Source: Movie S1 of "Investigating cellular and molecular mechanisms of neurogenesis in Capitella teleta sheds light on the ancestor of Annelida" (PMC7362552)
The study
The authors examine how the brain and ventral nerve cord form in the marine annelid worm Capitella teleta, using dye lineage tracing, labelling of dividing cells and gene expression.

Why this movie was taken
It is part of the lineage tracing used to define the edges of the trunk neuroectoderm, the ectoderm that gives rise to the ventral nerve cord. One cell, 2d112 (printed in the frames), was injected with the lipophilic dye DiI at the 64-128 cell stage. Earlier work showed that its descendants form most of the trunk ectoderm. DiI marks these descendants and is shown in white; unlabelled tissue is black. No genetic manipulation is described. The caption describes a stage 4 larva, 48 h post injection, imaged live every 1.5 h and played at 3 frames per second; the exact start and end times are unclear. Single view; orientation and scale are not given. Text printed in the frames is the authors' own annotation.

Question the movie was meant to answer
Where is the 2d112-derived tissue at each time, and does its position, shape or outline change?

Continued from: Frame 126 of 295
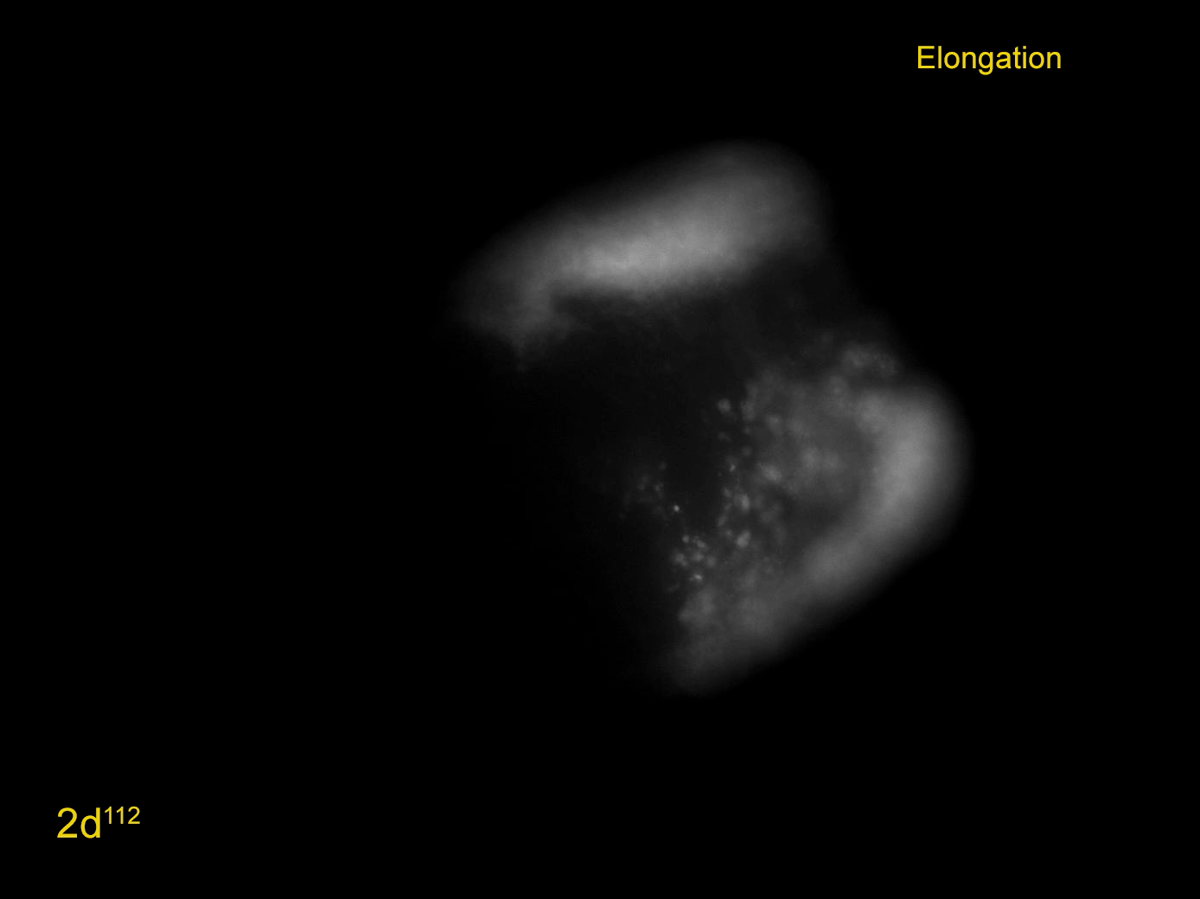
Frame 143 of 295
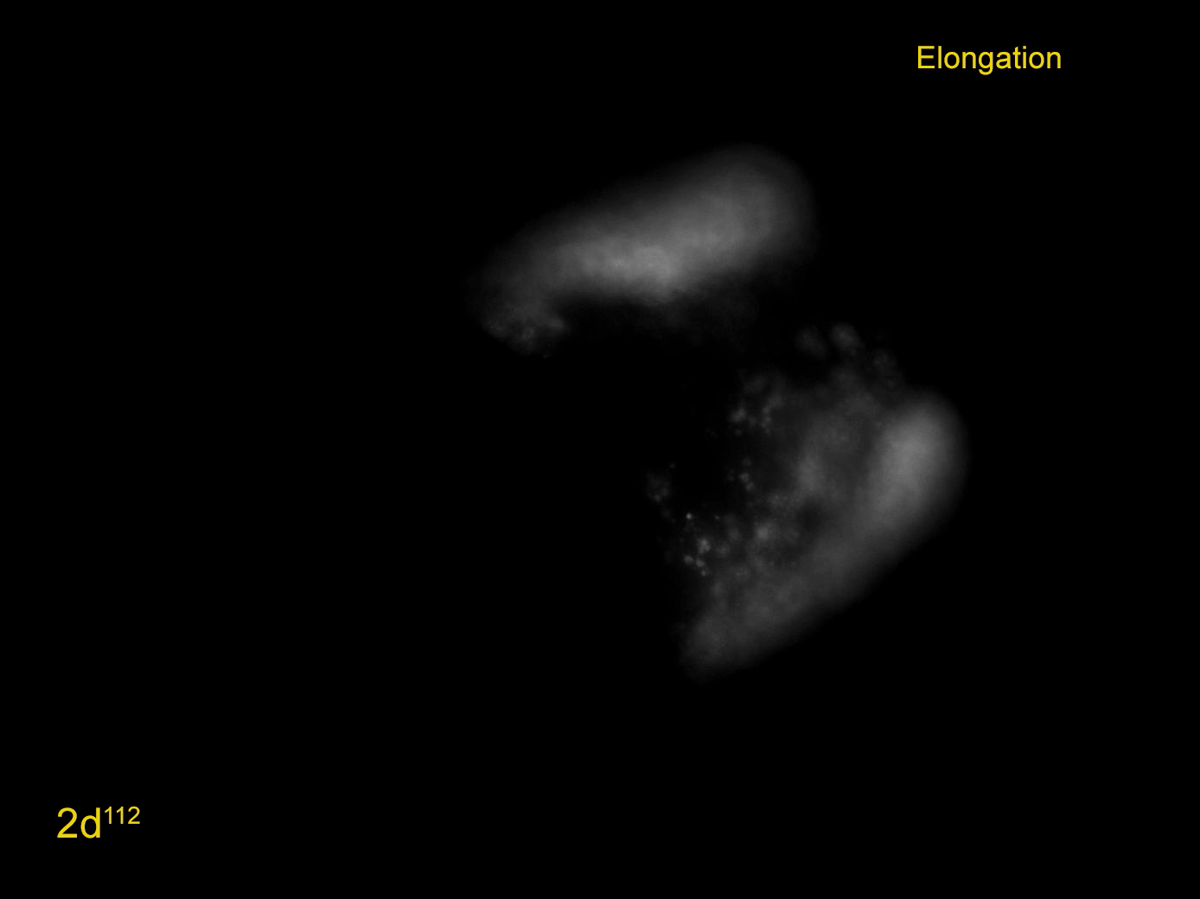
The trunk ectoderm again makes little net progress toward the ventral midline, but part of it reorganises at the end of the mottled sheet farthest from the probable head. There, early in the interval, a few rounded, roughly cell-sized patches separate from the hazy margin and come to lie slightly closer to the opposite band, where they stay. They could be individual clone cells spreading or rearranging at the edge, although a focus change could have resolved cells already present.

The foremost specks keep much the same grouping and shift slightly with the sheet, suggesting that they are carried by their tissue rather than crawling independently. The opposite band stays put too, though its inward lobe looks more granular.

The tip beside the probable head border draws back slightly as the signal dims, so the small gain I noted earlier is not sustained elongation. The outer rim fades in the same late dimming, which does not show that tissue broke.

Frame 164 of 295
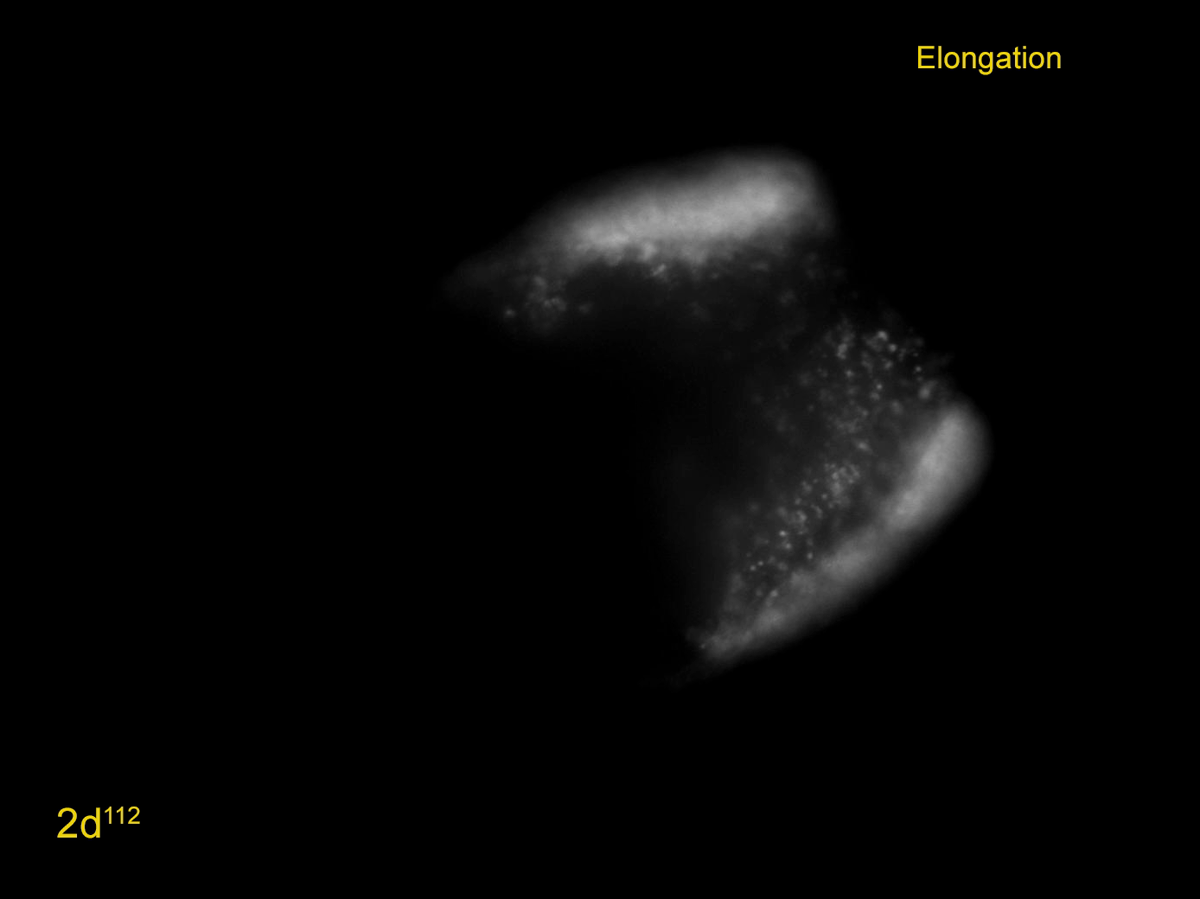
The trunk ectoderm mostly holds its position, then abruptly changes appearance at the last timepoint: both lateral bands thin and sharpen, and their ends beside the probable head border taper farther outward. This could be the start of the labelled elongation, with cells stretching or intercalating along the body axis. The trunk as a whole does not narrow, however. Its flanks end slightly farther apart than before, the opposite of convergence. The foremost specks near the midline vanish at the same step, and many fine specks appear closer to the lateral band and along the opposite sheet's inner edge. Such a widespread change, with sharper flanks and lost ventral detail, is more likely a shift of focus toward the sides of the body, or a slight roll, than cells migrating backward.

Fine specks and weak haze now span much of the end farthest from the probable head, supporting labelled tissue continuing around it. The central midline remains open. The rounded patches I described as separating at that end had already blended back into the sheet earlier in this interval, so they are weak evidence of sustained spreading.

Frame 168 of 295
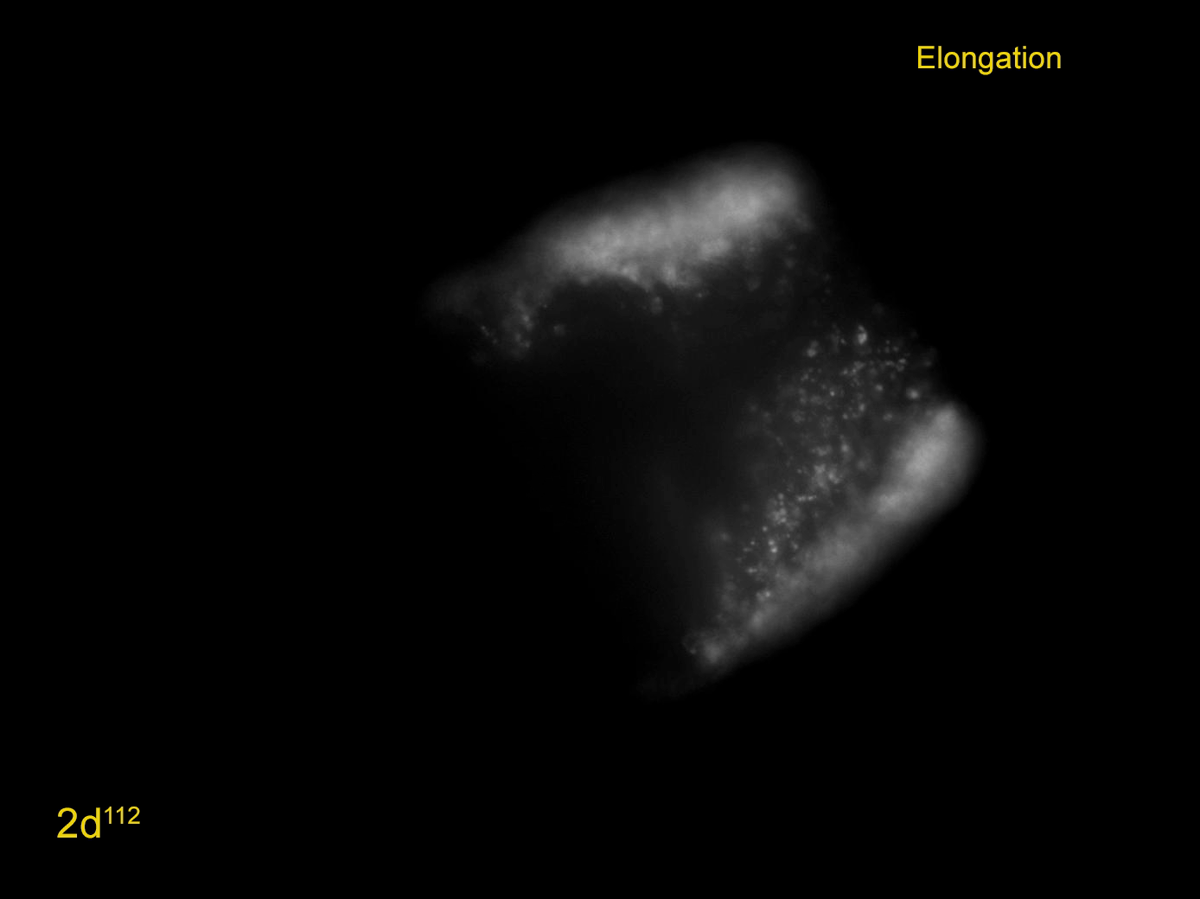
The trunk ectoderm edges inward again on both sides of the ventral gap, without clear lengthening. The opposite band's inner margin shifts toward the midline more than its outer border, so the band regains some breadth, and its speckled cluster beside the probable head border also moves inward. The mottled side shifts slightly inward as a whole, carrying its lateral band and most specks with it. Cells spreading toward the midline could contribute, but a small roll or focus change would also explain movement shared by band and specks.

The labelled tips near the probable head border reach slightly farther out. On the opposite side, the other end shifts the same way, so that is mostly displacement; on the mottled side, the gain is faint haze, weak evidence for elongation. The two clusters of specks on the mottled side now merge into a more continuous field. Many are much smaller than the rounded patches, which favours dye-filled vesicles over whole cells. The midline remains open.

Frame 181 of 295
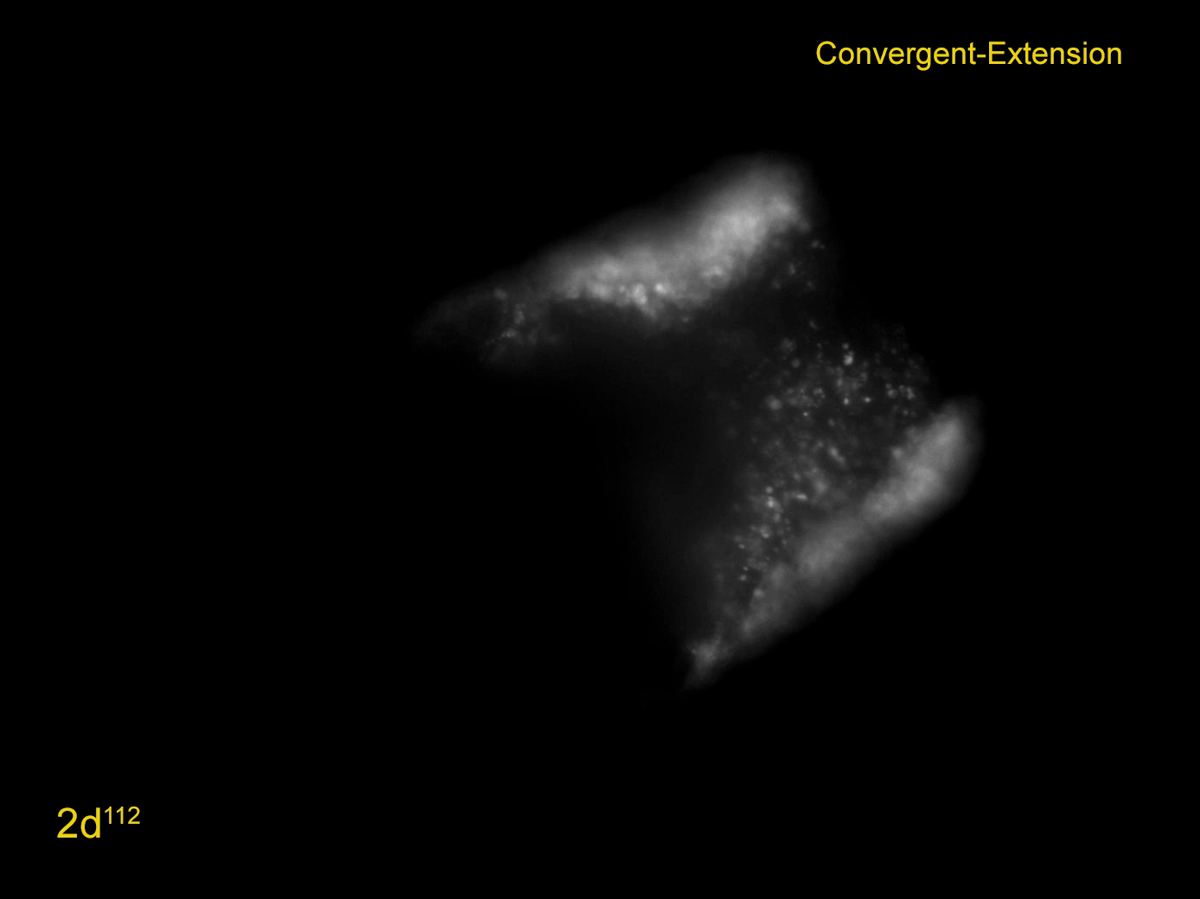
The trunk ectoderm now pinches in across its middle, the first shape change that fits the authors' new label, convergent extension. In other embryos this process narrows and lengthens tissue as cells intercalate between their neighbours. The clone nearly holds its shape until late in the interval. The middle of the opposite band then bows toward the ventral midline while its end far from the probable head moves less, leaving its outer border slightly concave. The mottled side's lateral band gains a shallower waist, and both its ends reach slightly outward. Across its middle, the trunk loses about a tenth of its flank-to-flank width in this one step.

Many specks also lie a little closer to the midline, so the gap narrows from both sides. Simple rolling should shift both sides the same way, so it does not easily explain this two-sided narrowing. The flanks stay equally sharp, so refocusing is not a good explanation either. Bending or body contraction could still contribute, especially since the change is abrupt. The lengthening is small, no cell exchanging neighbours can be followed, and the midline remains open.

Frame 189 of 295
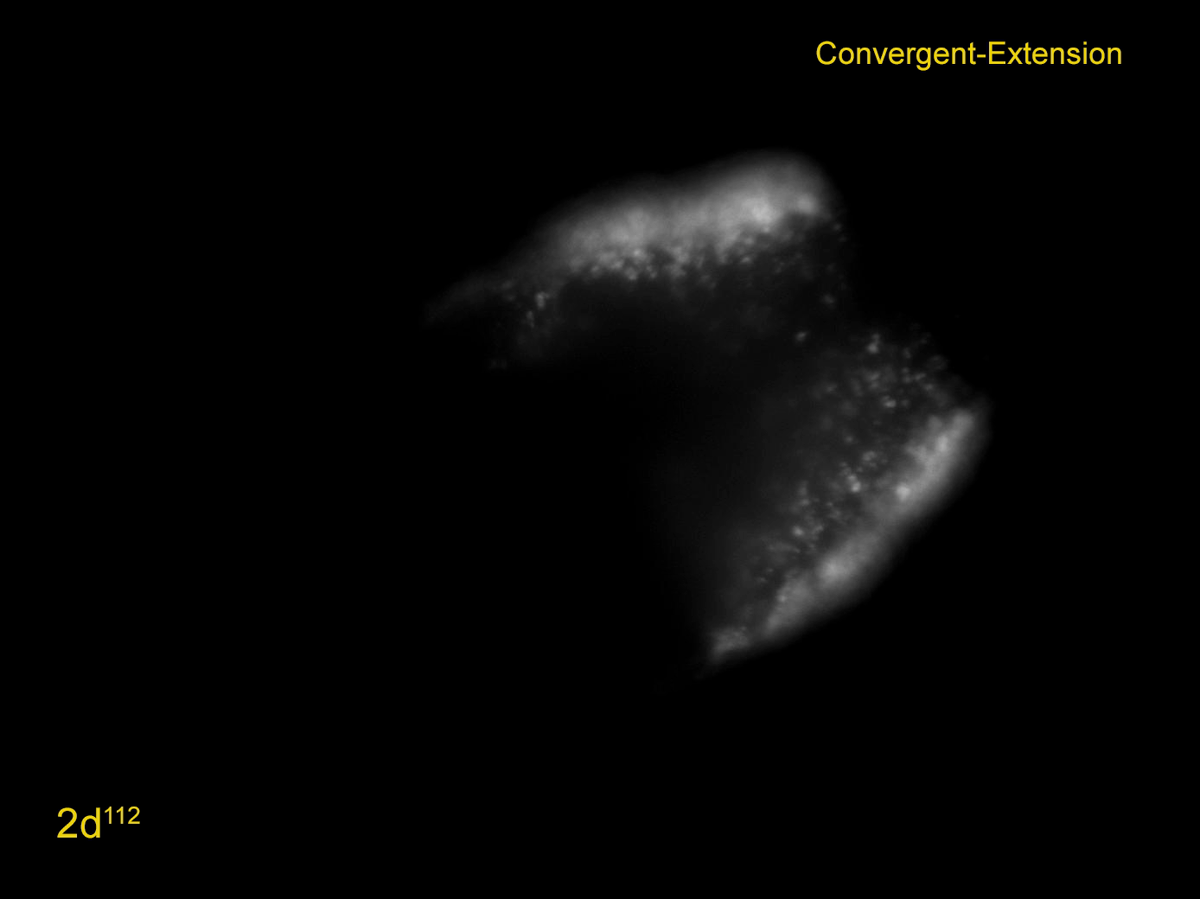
The trunk ectoderm loses the waist it had just formed, and both sides draw back from the ventral midline, so the gap widens. The opposite band's middle no longer bows inward: its inner edge retreats, its outer border rounds out again, and a fringe of specks lines its ventral margin. On the mottled side, the foremost specks now lie closer to the lateral band, which becomes thinner and sharper and curves outward. Its tip beside the probable head border pulls back, so that side looks slightly shorter, not longer.

This reversal weakens my earlier reading of the pinch as convergent extension, because cells that have exchanged neighbours would not be expected to undo it so readily. Body contraction and relaxation, or refocusing toward the embryo's flanks, is more likely; blurrier ventral specks beside a sharper lateral band favour refocusing. Scattered specks still span the end farthest from the probable head, but the central midline remains open.

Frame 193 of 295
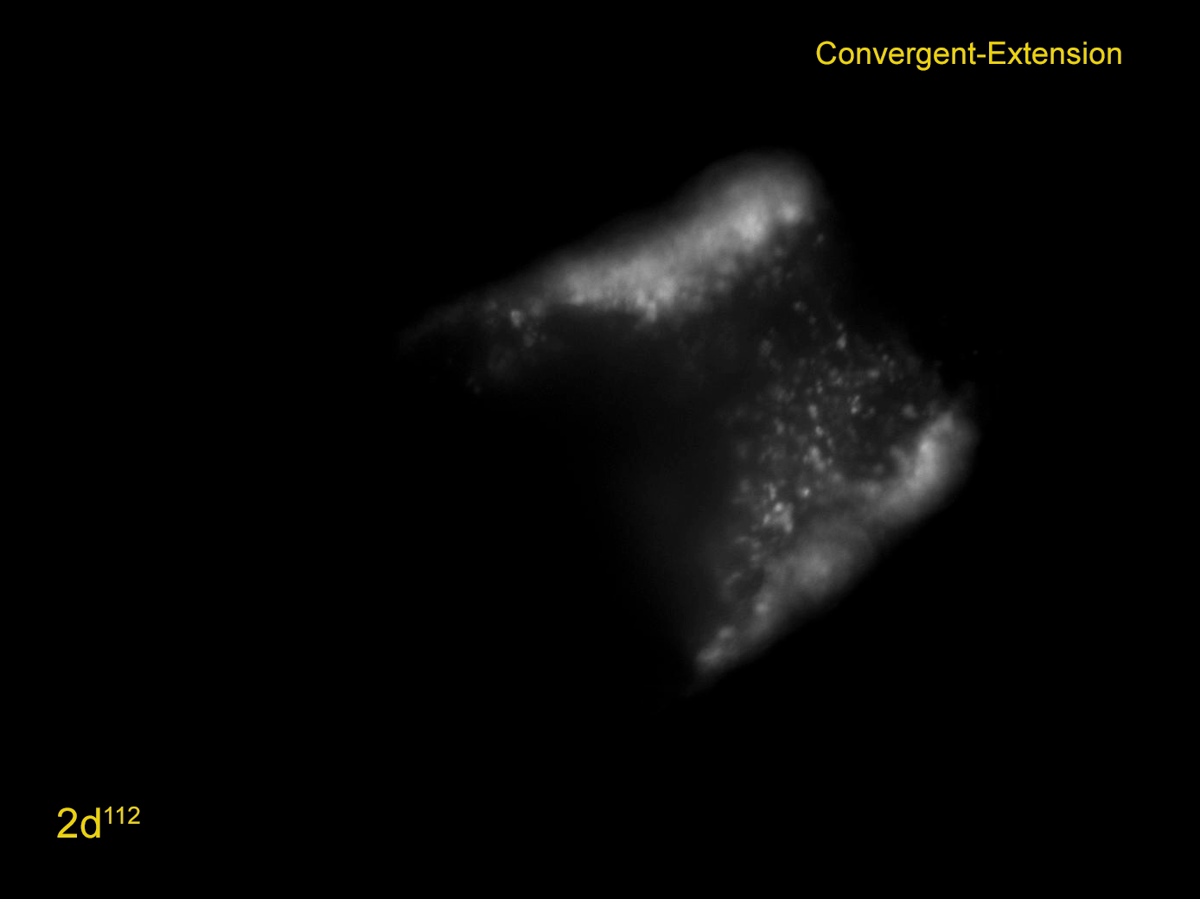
The trunk ectoderm pinches inward again from both sides, recovering the waist it had just lost. The opposite band's outer border flattens as its middle and head-ward half swing toward the ventral midline, while its far end stays nearly fixed. On the mottled side, the lateral band becomes indented and many specks lie farther toward the midline. Both tips beside the probable head border reach slightly outward, so the clone looks narrower and a little longer, as convergent extension predicts.

The specks sharpen while parts of the lateral band blur, so a more ventral focus probably exaggerates their advance. Focus alone does not easily explain the opposite band's displaced outer border, so I leaned too heavily on refocusing in my last note. A pinch that comes and goes could reflect body contraction or bending superimposed on slower cell rearrangement; no cell intercalation can be followed here. Scattered specks more nearly bridge the end farthest from the probable head, but the central midline remains open.

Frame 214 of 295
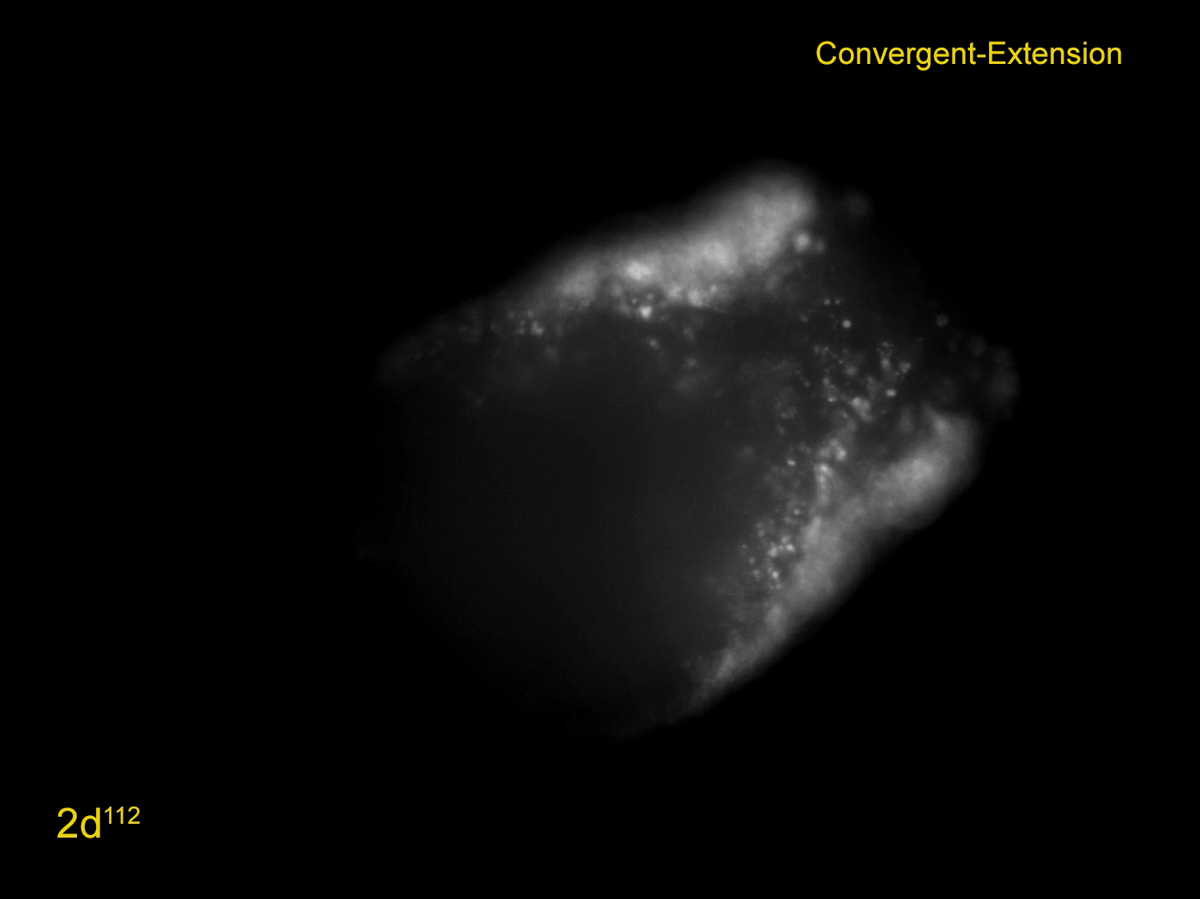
The trunk ectoderm keeps its pinched waist this time, while its specks on the mottled side gather into a narrower strip beside the lateral band. At every timepoint in this interval the trunk's middle stays narrower than before the waist first formed, usually by about a tenth. That persistence supports a lasting change of tissue shape, as convergent extension predicts, better than the earlier pinch, which reversed quickly. The strip, however, forms partly because the foremost specks lie farther from the midline, the opposite of convergence, so refocusing or a slight roll probably contributes. On the opposite side, specks and hazy patches extend inward from the band, but the midline remains open.

Faint tissue at both head-ward tips reaches farther outward, and rounded, roughly cell-sized patches appear beyond the end farthest from the probable head. They could be labelled cells at the growing posterior end, but most of this change comes with a brighter background, so it is weak evidence of lengthening within this interval. A faint glow now fills the rounded cap between the head-ward tips, supporting its identity as head tissue outside the clone; it is probably autofluorescence or scattered light rather than new labelling. It also outlines the whole larva, which is clearly narrower, and probably longer, than when the cap last glowed about as strongly near frame 26.

